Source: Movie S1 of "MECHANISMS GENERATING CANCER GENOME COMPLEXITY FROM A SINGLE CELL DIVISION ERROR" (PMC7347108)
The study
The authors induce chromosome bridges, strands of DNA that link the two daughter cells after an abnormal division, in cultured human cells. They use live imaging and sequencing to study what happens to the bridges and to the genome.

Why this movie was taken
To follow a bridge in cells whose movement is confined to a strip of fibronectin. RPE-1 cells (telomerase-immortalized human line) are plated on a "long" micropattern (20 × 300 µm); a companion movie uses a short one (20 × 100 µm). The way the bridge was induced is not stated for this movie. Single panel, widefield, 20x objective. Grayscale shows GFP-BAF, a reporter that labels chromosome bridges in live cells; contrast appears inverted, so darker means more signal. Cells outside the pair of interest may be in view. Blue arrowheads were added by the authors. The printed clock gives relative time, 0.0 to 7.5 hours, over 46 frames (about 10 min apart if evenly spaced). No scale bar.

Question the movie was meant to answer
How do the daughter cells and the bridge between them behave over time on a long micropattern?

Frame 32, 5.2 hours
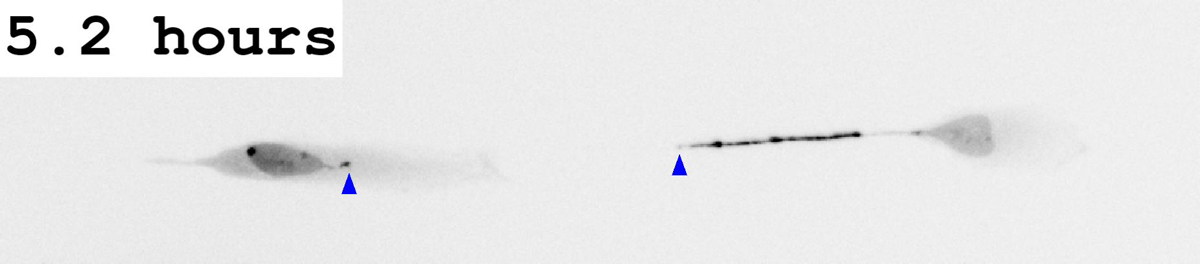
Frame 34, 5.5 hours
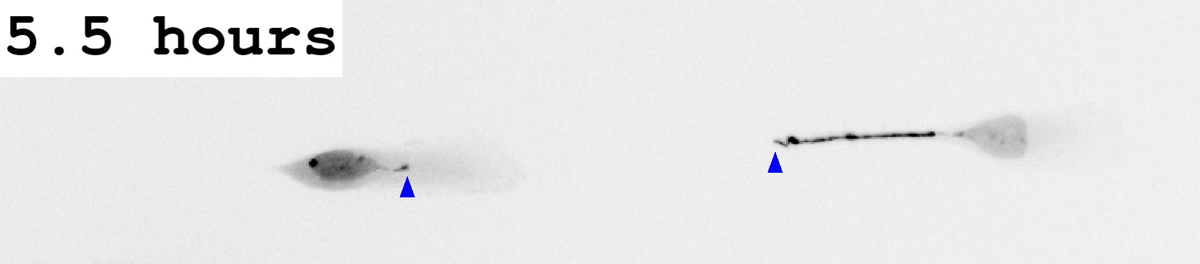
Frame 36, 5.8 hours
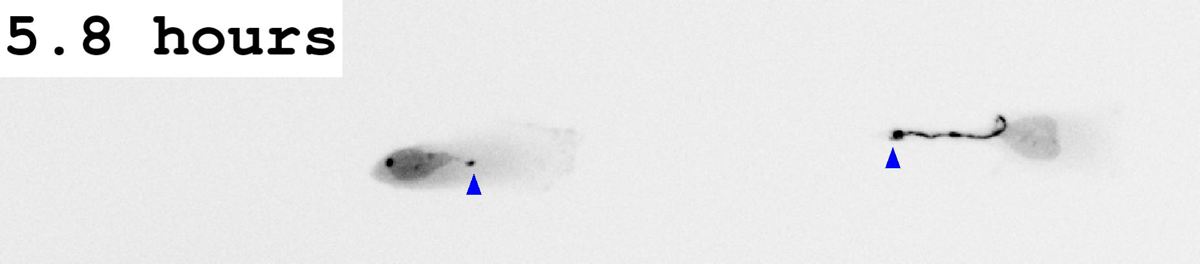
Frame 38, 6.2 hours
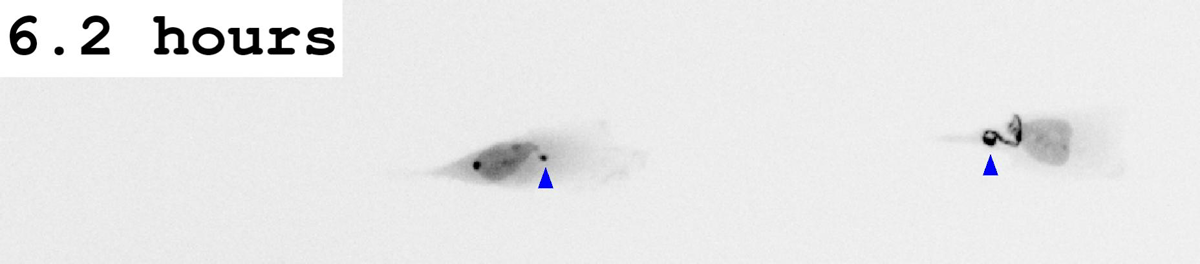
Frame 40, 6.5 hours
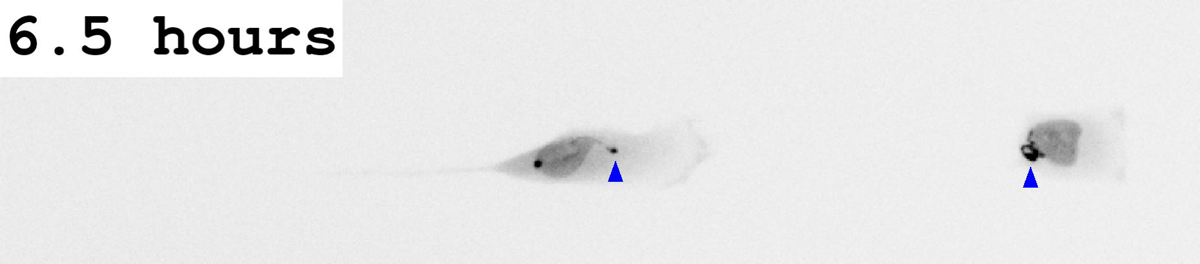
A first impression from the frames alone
Pale proximal chromatin disappears at the nucleus, but BAF-coated chromatin buckles outside it. Seen: by 5.7 h the pale stretch between nucleus and labelled segment is almost gone while the labelled segment is still nearly straight. Once the labelled segment reaches the nuclear margin, it curls (5.8 h), forms a wide loop (6.0 h) and crumples outside (6.2-6.5 h). Known: BAF cross-links DNA and recruits membrane proteins. Inference: unlabelled chromatin may be able to retract into the nucleus, whereas BAF-coated, membrane-associated chromatin cannot pass the neck. BAF coating would then help decide whether broken bridge DNA is reincorporated or left as a micronucleus-like mass. Alternative: the contracting cell rear pushes the whole remnant and the pale part is simply compressed.

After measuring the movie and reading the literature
Broken DNA bridge crumples beside the nucleus
In one cell, after a DNA bridge snapped, a faint piece next to the nucleus shortened and brightened while the bright piece beyond it slid in and crumpled at the nucleus, but the movie cannot show whether any of that DNA entered the nucleus or what moved it.

The decisive tests cannot be run on this movie. It has one BAF channel and one event with this layout, so whether DNA entered the nucleus, whether BAF matters and what force acted all remain untested.

What is seen is clear. After the bridge breaks, the right-hand daughter keeps a pale stretch next to its nucleus and a bright BAF segment beyond. The gap stays near 60 px for about an hour, then closes from 63 to 7 px between frames 32 and 35. Meanwhile the bright segment moves in without changing length, spot spacings holding to 1-2 px. It curls at frame 36, loops at 37 and crumples by 39-40; a mass remains at the last frame.

The first reader proposed that pale chromatin enters the nucleus and coated chromatin cannot. Entry alone should leave the remaining pale stretch equally bright per unit length. Instead its signal rises from 104 to 177 as it halves, where overlap of its ends predicts 94-111. So most of it appears to concentrate outside. The rear of the bright segment moves at 43-58 px per frame through contact, and its tip folds before contact. This suggests pushing by the retracting cell tail, an inference without an actin label.

The other daughter's weakly labelled remnant shortens from about 78 to 20 px, but leaves a bead outside for 3.3 hours whose signal rises fourfold. Thus one of one weak remnants was not fully absorbed. In Movie S3 a remnant also shortens outside the nucleus, and bright chromatin bends far from it.

Several measurements cut the other way. The pale signal was already rising at constant length, so new BAF may contribute. Gap signal fell 22%, the left tail lost signal, and the neck bead came 14 px closer, all compatible with partial uptake. After contact the bright contour seemed 17-30% shorter, through overlap, contraction or entry. The hour's lag argues against simple recoil at breakage.

The paper shows this pair (Fig. 1B), describes taut and slack bridge segments (Fig. 1D) and draws stubs left in the cytoplasm (Fig. 6D). I found no account of the gap closing or the loop there, nor in Figs S4-S6. PMC13258145 says BAF stabilizes bridges and cites fly evidence that BAF promotes reintegration, opposite to the proposal.

I put about 65% on shortening outside plus tail retraction, and about 12% on a BAF barrier. What is left is one measured example of a known kind.

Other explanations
(a) First reader's: pale chromatin retracts into the nucleus and BAF coating blocks entry, about 12%. For: order of events; neck bead nears nucleus by 14 px; 22% signal loss; left tail loses signal. Against: pale density rises 104 to 177 where entry alone predicts 94-111; the left weak remnant leaves a bead outside. Label, DNA density, tension and position are confounded.
(b) DNA entry of pale material without any BAF barrier, the bright part simply being too bulky or reaching the nucleus last, about 10%. Same for and against as (a), without needing BAF.
(c) New BAF binding brightens the pale stretch while it moves, about 12%. For: slow rise at constant length in frames 23-32. Against: the rise speeds up with shortening (109 to 177 in one frame); landmarks translate rather than a coating front advancing.
(d) Artefact of focus, projection or splice, about 1% for the gap closure and loop; projection remains possible for the final position and for the contour loss in frames 36-37.

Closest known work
Nearest: PMC7347108 (source; opened). Same pair, taut/slack bridges, retraction and stubs outside the nucleus. Left as new: the measured gap closure and the folding at the nucleus, in one cell.
PMC13258145 (opened in passages): BAF binds and stabilizes bridges; BAF loss gives broken remnants that appear to retract and recruit cGAS. It cites Drosophila work in which BAF PROMOTES reintegration, the opposite sign to the proposal. It does not, in passages read, compare coated and pale parts of one bridge.
PMC10322708 (opened in passages): broken bridge chromosomes form micronucleus-body-like structures.
PMC9839490 (Drosophila) and PMC4687025 (telomere crisis): tried, not open.
PMC12528419 (abstract only): tension on nuclei joined by intact bridges.

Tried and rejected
A check segmentation merged neck, nucleus and mass; not used. Boundary detectors in checks sometimes took the neck bead for the coated end; only the nuclear edge from a check is used, and spots replaced the rest. A check rows before frame 23 share that confusion. A check left-tail length failed after frame 27; redone in a check. A check: frame 28 contour used the neck bead as its end, so it is discarded; S3 bright-pixel counts are unreliable because the filter suppresses thick bright regions, so only extents are used and S3 brightening is not claimed. Nuclear integrated signal rejected as a test of entry: pale signal is a few percent of it. My first wording, that the strand is inextensible throughout and that breakage triggers recoil, was withdrawn after a check and after noting the hour's lag. Searches found no title or abstract on folding of broken bridges at the nucleus.

